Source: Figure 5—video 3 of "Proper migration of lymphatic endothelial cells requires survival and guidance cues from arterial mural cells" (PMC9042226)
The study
The authors film lymphatic endothelial cells (LECs) in the trunk of living, anaesthetised zebrafish embryos. At this stage LECs lie at the horizontal myoseptum, from which they normally move dorsally or ventrally, mostly along arterial intersegmental vessels. The authors test what mural cells, chemokines and growth factors do in this step.

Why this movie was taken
It is the combined-treatment condition, to be compared with embryos without heatshock and with heatshock alone. The embryo carries hsp70l:sflt4; a 1 h heatshock at 37°C makes it express soluble Flt4 (Vegfr3), which traps Vegfc. It is also in 20 µM AMD3100, a Cxcr4 inhibitor. Magenta: flt1 reporter, arteries. White: lyve1b:DsRed2, veins and lymphatics. Single panel, confocal stack images. The caption says imaging is from 60 hours post fertilization; the text says treatment from 60 and imaging from 62. The printed clock runs from 00:00:00 to about 13 h. Scale bar 50 µm.

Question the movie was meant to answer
How do LECs behave over time, in position, shape and integrity, when both signals are blocked?

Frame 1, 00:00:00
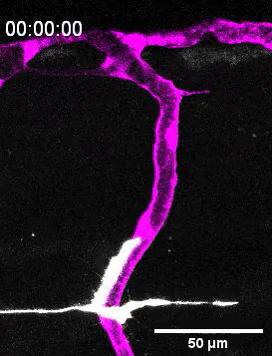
The system is an early trunk lymphatic network using an artery as its road. The flt1 reporter outlines an arterial intersegmental vessel rising from the horizontal myoseptum to the dorsal longitudinal vessel; a darker core marks lumen along most of it, but a bulky solid stretch about 10 µm long fills it at the level of the LEC tip, probably an endothelial cell body or a local narrowing. Lyve1b:DsRed2 marks the LECs, which reach the myoseptum as parachordal cells and then normally migrate along such arteries to build the trunk lymphatics. In earlier zebrafish work, Cxcl12-Cxcr4 signalling guided these cells along arteries and trunk lymphatics failed without vegfc or flt4 (PMC6881116); Vegfr3 signalling also supports LEC migration, survival and proliferation (PMC6516831). Here AMD3100 blocks Cxcr4 and soluble Flt4 soaks up Vegfc, so the test is whether LECs can still advance, or even stay intact, without either input.

At the start the LECs look continuous and healthy. One portion has already turned dorsally, lying against the artery for roughly 35 µm with a rather blunt tip, while thin processes run both ways along the myoseptum from the crossing point. This climb probably began before the block took full effect, since secreted trap must accumulate after heatshock. One frame cannot show whether the tip is moving, or how many cells are present. The artery carries a fine filopodium-like side projection near its dorsal end, so its endothelium still seems able to extend protrusions.

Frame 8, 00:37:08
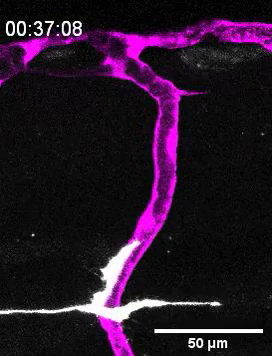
The LECs gain no ground but stay motile, reshaping in place and withdrawing one arm. The process along the myoseptum shortens by about 8 µm in 37 minutes and now ends in a small rounded knob, as expected when a protrusion loses adhesion at its tip and actomyosin pulls its contents back. The dorsal tip holds its place against the artery, tapering slightly without climbing.

Behind that tip, the dorsal portion is no longer an even strap: it narrows just above the myoseptum and bulges away from the artery with a ragged edge. Cytoplasm is therefore being redistributed, and the LEC can still push out membrane, but sideways rather than along its road. That would fit a loss of directional or adhesive input from Cxcl12 and Vegfc, though LECs also probe and retract normally, so one interval cannot settle it. The artery keeps its course, while the thickening midway along its wall, probably an endothelial cell body, slides ventrally by about 3 µm. The track is still there, so its loss does not explain the lack of advance.

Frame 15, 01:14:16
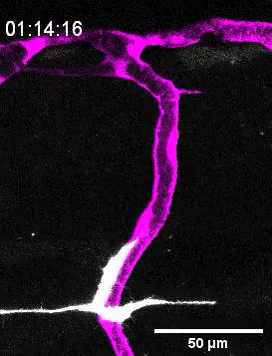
The LECs stay parked and tidy up their outline rather than migrate. The ragged bulge on the dorsal portion has been drawn back in and the narrow waist beneath it has filled, leaving a smoother, more even strap along the artery. Cortical actomyosin probably pulled the sideways protrusion back while cytoplasm flowed into the thin stretch. The bulge was therefore a transient probe that found no lasting hold, which weakens my earlier suggestion that the LEC was pushing out in a misdirected way.

The dorsal tip narrows to a point but gains no clear ground, so more than an hour has passed without a real climb. The process along the myoseptum shortens only another 2 µm or so and loses its end knob, so its withdrawal has slowed. Membrane turnover and contractility thus persist under the double block, while net advance is missing. The LECs remain connected, with no fragmentation, so any survival effect has not yet shown itself.

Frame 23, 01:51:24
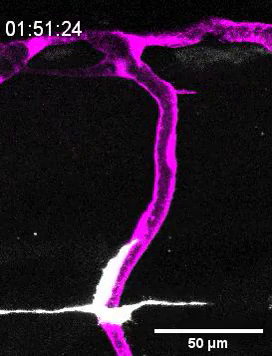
The LECs remain stalled on the artery, and slow loss of reach along the myoseptum is the only clear change in them. The dorsal tip is still pointed and level with where it was, so nearly two hours have passed without a climb. The myoseptal process gives up another 4 µm or so and now thins to a faint end, which suggests its adhesions are failing gradually rather than the whole arm snapping back. The dorsal strap and the mass at the crossing stay thick and joined, with no blebbing or breaks, so the double block has not yet visibly cost the LECs their integrity.

The artery, by contrast, is still remodelling: its dorsal bend becomes smoother, and the thickening midway along its wall, probably an endothelial cell body with its nucleus, slides ventrally by about 3-4 µm. If blood runs dorsally here, as is usual in an arterial intersegmental vessel, that is against the flow. In another zebrafish study, endothelial cells in such arteries pointed upstream but did not migrate (PMC6294260), so flow is not an obvious explanation. The LECs therefore stall beside an artery whose own cells are still moving.

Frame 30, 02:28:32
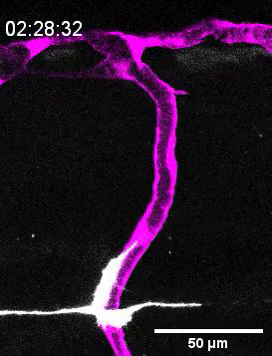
The LECs now begin to pull back from the artery: the bulk of the dorsal portion withdraws toward the myoseptum while its tip stays attached. What was a tapering strap now has a blunt shoulder several micrometres lower, joined to the old tip by a thread about 10 µm long. This looks like a retraction fibre, left when cortical contraction draws cytoplasm back faster than the tip adhesions release. A thin leading process ahead of a climb would look similar, but the tip has not advanced and the body behind it has retreated. The myoseptal process loses another 2-3 µm, so both arms are shrinking, still without fragmentation.

The artery's side projection also shortens by about 4 µm, so retraction is not confined to LECs. Just above the LEC tip, the arterial lumen is still interrupted by the solid stretch present since the first image, probably an endothelial cell body or local narrowing, so whether blood passes here is unknown.

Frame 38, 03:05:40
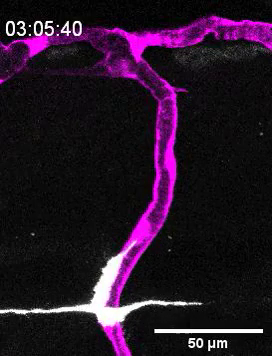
The LECs' retreat pauses rather than progressing. The thread from the dorsal shoulder to the old tip keeps its length and attachment, and the shoulder loses no further height. A retraction fibre would usually shorten or detach if the body kept pulling, so contraction and tip adhesion now seem balanced. A stalled leading process is therefore also possible, and "begin to pull back" may have overstated a single reshaping step. The myoseptal process also stops shortening.

The clearest change is at the crossing point, where the LEC mass tightens: its lobe on the side of the shortened arm draws in by about 3 µm. Cortical tension is probably rounding up this spread edge, or cytoplasm is shifting out of it. The LECs remain joined and unfragmented after three hours.

The solid stretch of artery above the tip persists with lumen on both sides, favouring a bulky endothelial cell body over collapse, though patency across it remains unproven.

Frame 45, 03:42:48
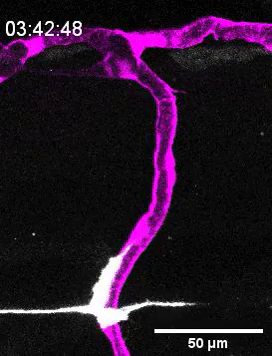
The LECs resume their slow loss of reach, now from the dorsal tip itself. The thread along the artery shortens by about 3 µm while the shoulder beneath it stays level. The far adhesions have therefore probably let go, and the fibre is being reeled in without dragging the body down. This favours a retracting process over the stalled leading process I allowed last time, although a small, reversible probe could do the same. The myoseptal process also thins and recedes by roughly 3 µm, so its pause was brief.

At the crossing, the LEC mass pushes out a small angular lobe beneath the base of that process, partly reversing the earlier tightening. The cells can thus still extend membrane locally, but they gain no ground along the artery. They remain joined and unfragmented.

In the artery, the mid-wall thickening shifts ventrally again by a few micrometres, supporting ongoing endothelial rearrangement beside the stalled LECs.

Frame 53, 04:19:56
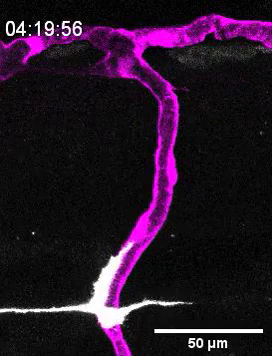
The LECs still swap small extensions and retractions without net progress. The thread along the artery regains about 2 µm and broadens into a tapered point, while the shoulder beneath it stays level. Its far end is therefore still able to protrude, or cytoplasm is refilling it. This supports the small reversible probe over my earlier reading of a fibre being reeled in after its adhesions let go. The gain only roughly offsets the last loss, so it is not a climb.

The angular lobe at the crossing is drawn back into a rounder mass, so that outgrowth was also short-lived. Only the myoseptal process keeps losing reach, its faint end disappearing to leave a sharp tip. After more than four hours the LECs remain joined and unfragmented, so stalled migration, not cell loss, is the visible state so far.

The artery's mid-wall thickening shifts another 2 µm or so ventrally and becomes more compact, while the wall just dorsal to it thins, as expected if an endothelial cell body is sliding along the vessel.

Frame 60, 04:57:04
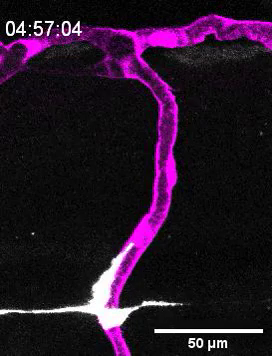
The LECs' bulk draws down toward the myoseptum again while the dorsal tip keeps its hold on the artery. The blunt shoulder collapses into a slope with a small knob left on it, 2-3 µm lower, so the portion behind the tip is thinner while the broad part near the crossing stays full. Cytoplasm is probably being pulled or squeezed toward the cell body faster than the tip adhesions let go. This revives the retraction-fibre reading: the slender stretch lengthens because the body retreats, not because the tip advances.

The myoseptal process loses another 3-4 µm, while the crossing mass spreads slightly into a point beneath its base. The LECs remain joined and unfragmented after nearly five hours.

Just above the LEC tip, the solid arterial stretch again fills almost the whole vessel over about 10 µm, much as it did at the start, which could be an endothelial body across the tube or local lumen narrowing. The artery's dorsal side projection has almost gone, and its mid-wall thickening nearly stops sliding.

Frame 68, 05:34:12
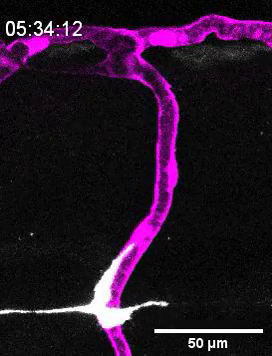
The LECs speed up their withdrawal along the myoseptum while holding their place on the artery. The myoseptal process loses roughly 6-7 µm, its largest loss since the first interval, and its fine sharp end is replaced by a small rounded knob. As before, this suggests the distal adhesions let go and the contents were pulled back into the stump.

The dorsal tip stays level, and the ragged slope behind it, with its small knob, becomes a smooth, slightly slimmer taper. The shoulder's collapse is thus complete, probably as cortical tension evened out the leftover membrane. The crossing mass extends slightly under the shrinking process, perhaps receiving its cytoplasm. The LECs remain joined and unfragmented after five and a half hours.

The artery's mid-wall thickening stays where it was, within about half a micrometre, so its long ventral slide has all but ended. The dorsal junction still reshapes, with a rounder bend and rearranged walls. A small dark gap appears within the solid stretch above the LEC tip, but bright material still crosses the whole vessel there, so patency remains unproven.

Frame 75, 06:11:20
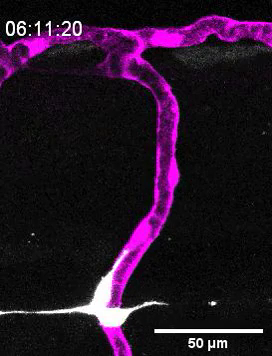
The LECs now lose ground on the artery itself: the dorsal tip, level through most of the movie, drops by about 4 µm, and the bulk behind it sinks further, leaving a thin taper above a shorter, broader base. Both ends move toward the myoseptum, so the tip adhesions have probably begun to yield to cortical tension. This supports retraction over a stalled climb, although the tip has previously regained small losses.

The myoseptal process keeps its length but loses its end knob and sharpens, while the crossing mass rounds up. A separate DsRed2-positive speck appears about 20 µm beyond that process, roughly where the arm once reached. It could be a shed fragment or a remnant strand beading up, the first hint of lost integrity, but a neighbouring LEC's process or drifting debris is equally possible. The main LEC body remains joined.

The artery persists, its dorsal junction gaining a sharper wall across the bend, so the LECs withdraw from a vessel that is still remodelling.

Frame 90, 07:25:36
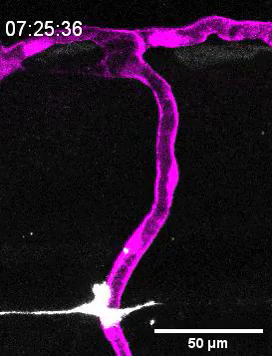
The LECs abruptly lose their dorsal portion and, for the first time, show convincing signs of failing integrity. Through the first half of the interval, the dorsal strap holds its tip against the artery and even thickens, with a ragged edge. Within the next 37 minutes it collapses into a lobed, bleb-like mass just above the myoseptum, roughly 15 µm below the old tip. A DsRed2-positive dot remains on the artery where that tip was, so the strap probably broke from its last adhesion.

The knobbly rounding suggests apoptosis, plausible if Vegfc trapping removes a survival signal, but forceful retraction could also bleb and shed membrane. The arms along the myoseptum remain, the shortened one losing another 3-4 µm, so death of one cell in a multicellular strand is possible.

The earlier distant speck has vanished, leaving its origin unresolved; another now lies ventral to the shortened arm. The artery stays intact, and the bulky endothelium beside the vacated stretch shifts ventrally by about 5 µm. Lumen now runs beside most of its formerly solid length, leaving only a short bright bridge across the vessel, which argues against lasting closure.

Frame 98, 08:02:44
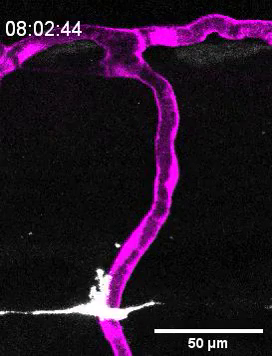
The dorsal LEC portion now breaks up rather than just rounding: the compact, bleb-like mass becomes ragged, knobbly columns separated by dark gaps, reaching about 6 µm further dorsally. A healthy migrating tip would extend as a smooth, tapered process, so this is probably a dying cell fragmenting into beaded protrusions and apoptotic bodies, not a renewed climb. It favours apoptosis over the purely forceful retraction I allowed last time, though no death marker confirms it.

The LEC material along the myoseptum stays continuous, with both arms smooth and the shortened one keeping its length, which supports loss of one cell within a strand whose other cells survive. The crossing mass flattens by 3-4 µm on its ventral side.

The detached dot moves about 4 µm and now lies beside the artery, so it is a loose fragment rather than the firmly anchored remnant I inferred. The ventral speck disappears, through clearance or drift. The artery stays intact, so the damage is selective to LECs here.

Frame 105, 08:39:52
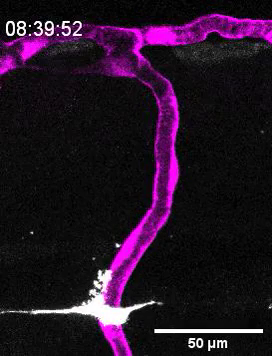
The dorsal LEC portion fragments further without retreating or climbing. Its ragged columns become a loose chain of small DsRed2-positive beads divided by more dark gaps and leaning toward the artery, with the top at the same level. A new speck lies a few micrometres beyond it. This supports the apoptosis reading, since retraction alone should pull the material back into the cell body. Clearance seems slow: no bead has obviously been engulfed, and the dot beside the artery has stayed put, so it may be loosely held rather than freely drifting.

The crossing mass rounds and bulges ventrally by about 3 µm, reversing its recent flattening. Either surviving cytoplasm is contracting there, or this cell is starting to round up too. Both myoseptal arms remain smooth and keep their length, so damage is still local.

The arterial lumen is now clearer above the debris, and endothelium at the dorsal junction spreads a tapered sheet toward the neighbouring vessel, so arterial cells remain protrusive while the LEC breaks up.

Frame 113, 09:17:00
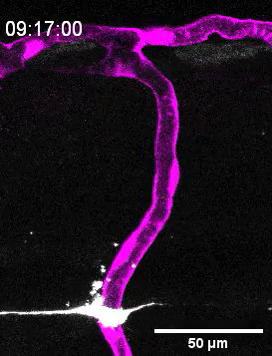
The dying LEC portion passes from fragmenting to dispersing. Its dense beaded columns have broken into a few isolated DsRed2-positive clumps, and much less material remains above the myoseptum. New specks lie over the artery, one near its far wall about 15 µm from the main clump, and another sits just above the longer myoseptal arm. This fits apoptotic bodies separating and being removed, probably by macrophages or neighbouring cells, although no phagocyte is labelled and some debris may have drifted out of the imaged depth. Clearance now looks faster than I suggested last time. Specks over the artery could lie on its surface or inside an endothelial cell; a projected view cannot tell.

The crossing mass stays bright and joined to both arms, without blebbing, so its recent rounding has not led to break-up. The shortened arm loses its end knob and thins to a faint tip. The surviving LEC material makes no new climb, while the artery remains intact, with its dorsal junction still reshaping.

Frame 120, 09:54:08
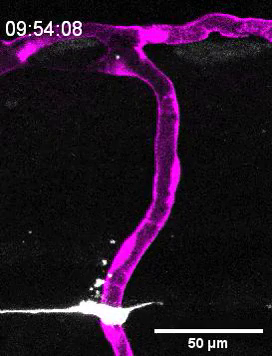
The dying portion is now cut off from the surviving LECs. The DsRed2-positive stalk that joined the debris to the crossing mass has gone, leaving a dark gap beneath a few loose beads. Some of that stalk was probably retracted into the mass, whose dorsal edge flattens and swells into a slightly knobbly shoulder toward the longer arm. Neighbouring LECs could be sealing off or engulfing dead material, but early blebbing of a second cell is also possible.

Clearance continues but is uneven: the speck at the artery's far wall and the one above the longer arm disappear, while the near-wall speck and the main clump persist. The bead pair appears as one spot, displaced dorsally by only 2-3 µm. A new speck at the dorsal junction, far from the debris, has no traceable source.

Both arms persist without a new climb, the shorter one ending in a faint dot again. The artery stays open-looking, with finer lines across it that may be endothelial borders.

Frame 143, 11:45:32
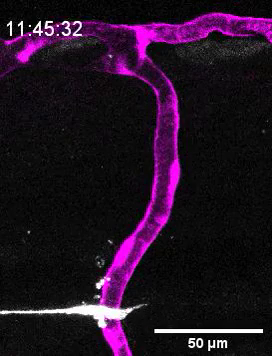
The surviving LEC material shifts from a rounded body to a thinner strap, and a second bout of break-up may be starting. For over an hour the crossing mass only flattens gently and its shoulder smooths, which weakens my suggestion of blebbing there. Within the last 37 minutes it thins abruptly, from about 8 to 5-6 µm, and a lobed DsRed2-positive knob appears on its ventral side against the artery. This could be a bleb from a dying cell, or a brief ventral probe; its knobbly outline and sudden onset lean toward the first. The shortened arm loses another 7 µm or so, more than half of it within those same 37 minutes, so the thinning and the arm's withdrawal come together, while the longer arm stays continuous.

Debris handling is slow. One bead dims into a faint ring of specks, as if being digested inside an unlabelled phagocyte, and the farthest bead fades. The main clump gathers into an oval, then looks lobed again.

The artery stays intact: its mid-wall thickening holds its place, and the bulky endothelium at the dorsal junction shifts into the branch point.

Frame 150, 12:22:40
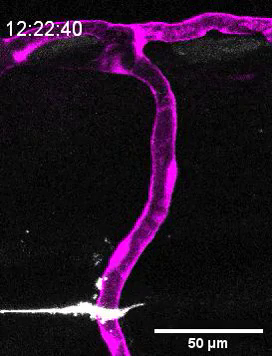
The surviving LEC material now blebs over a wider stretch, which strengthens the case for a second cell failing. The lobed ventral knob has shrunk to a small bead at the strap's ventral edge, so it was not a lasting outgrowth, but the strap's smooth outline has turned knobbly: its dorsal edge swells again toward the longer arm, and more beads line its ventral edge and the base of that arm. A DsRed2-positive speck lies over the artery just below, perhaps a shed piece of the knob. Cortical contraction during early apoptosis would roughen a cell in this way, although the strap remains continuous and death is not confirmed. The shortened arm keeps its smooth shape and length, so damage is uneven.

Older debris is still being processed slowly. The ring of specks breaks into a fainter scatter, consistent with digestion or dispersal, while the main clump compacts against the arterial wall.

The artery stays intact with its thickenings in place; a thin line crosses its dorsal part, probably an endothelial border.

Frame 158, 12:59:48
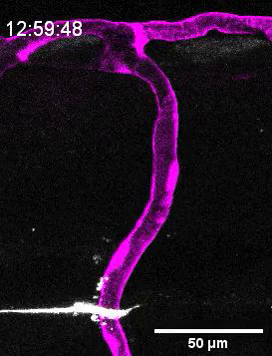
The surviving LEC strap appears to shed material rather than collapse. The ventral beads at its junction with the longer arm gather into a small clump just below the strap, almost separated from it, with a trail of DsRed2-positive specks over the artery. The swelling on the strap's dorsal edge toward the longer arm persists and broadens, its outline now smoother, so it is more likely a retained cell body or gathered cytoplasm than a row of brief blebs. Local shedding fits sublethal blebbing or early apoptosis. Because the strap is still continuous, my case for a second failing cell is not settled. The shortened arm loses another 2-3 µm, while the longer arm persists.

The older main clump loosens into a short column of beads on the arterial wall, reversing its compaction, so its clearance remains incomplete.

The artery stays intact. The thin line across its dorsal part fades, leaving a small step in the wall, as endothelial borders rearrange. Over 13 hours under the double block, LECs in this embryo stalled, retracted and partly fragmented beside a persisting artery; this movie alone cannot separate the two inhibitors' contributions.

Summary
Lyve1b:DsRed2-marked LECs normally use arteries as roads out of the horizontal myoseptum. Other work suggests that Cxcl12, through Cxcr4, and Vegfc, through Flt4, guide and sustain them (PMC6881116, PMC6516831). Here both inputs were targeted, with one image every 37 minutes. At 00:00 a dorsal LEC portion already lay along about 35 µm of artery. Its tip held almost level until about 05:34 without climbing, while the bulk behind it thinned and one myoseptal arm withdrew, unevenly. The cells still made brief protrusions, so they were stalled rather than inert. The tip slipped by 06:11, and between 06:48 and 07:25 the dorsal portion collapsed into a bleb-like mass. It broke into beads (08:02-09:17) and was cut off from the surviving LECs by 09:54. Debris cleared slowly. The remaining strap thinned by 11:45 and shed small pieces by 12:59 but stayed continuous, with its longer arm present. The shortened arm had lost about 45 µm. The flt1-positive artery persisted and kept remodelling throughout.

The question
In this embryo, the LECs did not migrate along the artery. They held position (00:00-05:34), lost reach, and then partly fragmented, leaving a thinner strap at the myoseptum (07:25-12:59). The movie clearly shows this sequence of position, shape and integrity, so it answers the descriptive question for these cells. The study's companion movies sharpen it: without heatshock an LEC climbed to the dorsal end of its artery within about eight hours, and with heatshock alone an LEC stalled and shortened to a compact body by about 09:00-12:14 but stayed whole. In AMD3100 alone, filmed from 51 hpf, a sprout still climbed. Stalling therefore also occurs with heatshock alone, and break-up is what this movie adds; each comparison is a single vessel, so this is suggestive. The movie cannot by itself exclude effects of heat or imaging, or confirm that either signal was fully blocked. Apoptosis is likely for the dorsal portion, given its blebbing and beading, but is unmarked. Failure of a second cell remains unsettled.

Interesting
1. Stalling and retraction preceded break-up by hours. Loss of attachment or guidance might lead to death, or falling survival signalling might cause both. The order is clear here; the cause is uncertain. Film LECs with a caspase reporter under each inhibitor alone, and test whether blocking apoptosis preserves stalled cells.

2. Two bulky arterial thickenings moved ventrally. The mid-wall one moved about 19 µm, nearly all before 06:11, so LEC collapse cannot have caused it. The one above the LEC tip, which filled the vessel at the start, moved about 12 µm, mostly after 06:11, ending beside the region the LEC had vacated, with lumen opening past it. These are probably endothelial cell bodies, moving upstream if blood runs dorsally here. That would be unexpected: in another study, endothelial cells in arterial intersegmental vessels pointed upstream but did not migrate (PMC6294260). The movement is fairly certain, its cause is not. Track arterial nuclei in control embryos, with blood flow altered, and after LEC ablation.

3. Debris remained more than five hours after collapse, some dimming into rings or scatter. Slow digestion by an unlabelled phagocyte is possible, but dispersal is equally so. Confidence is low. Add a macrophage reporter and an endothelial membrane marker, and deplete macrophages.

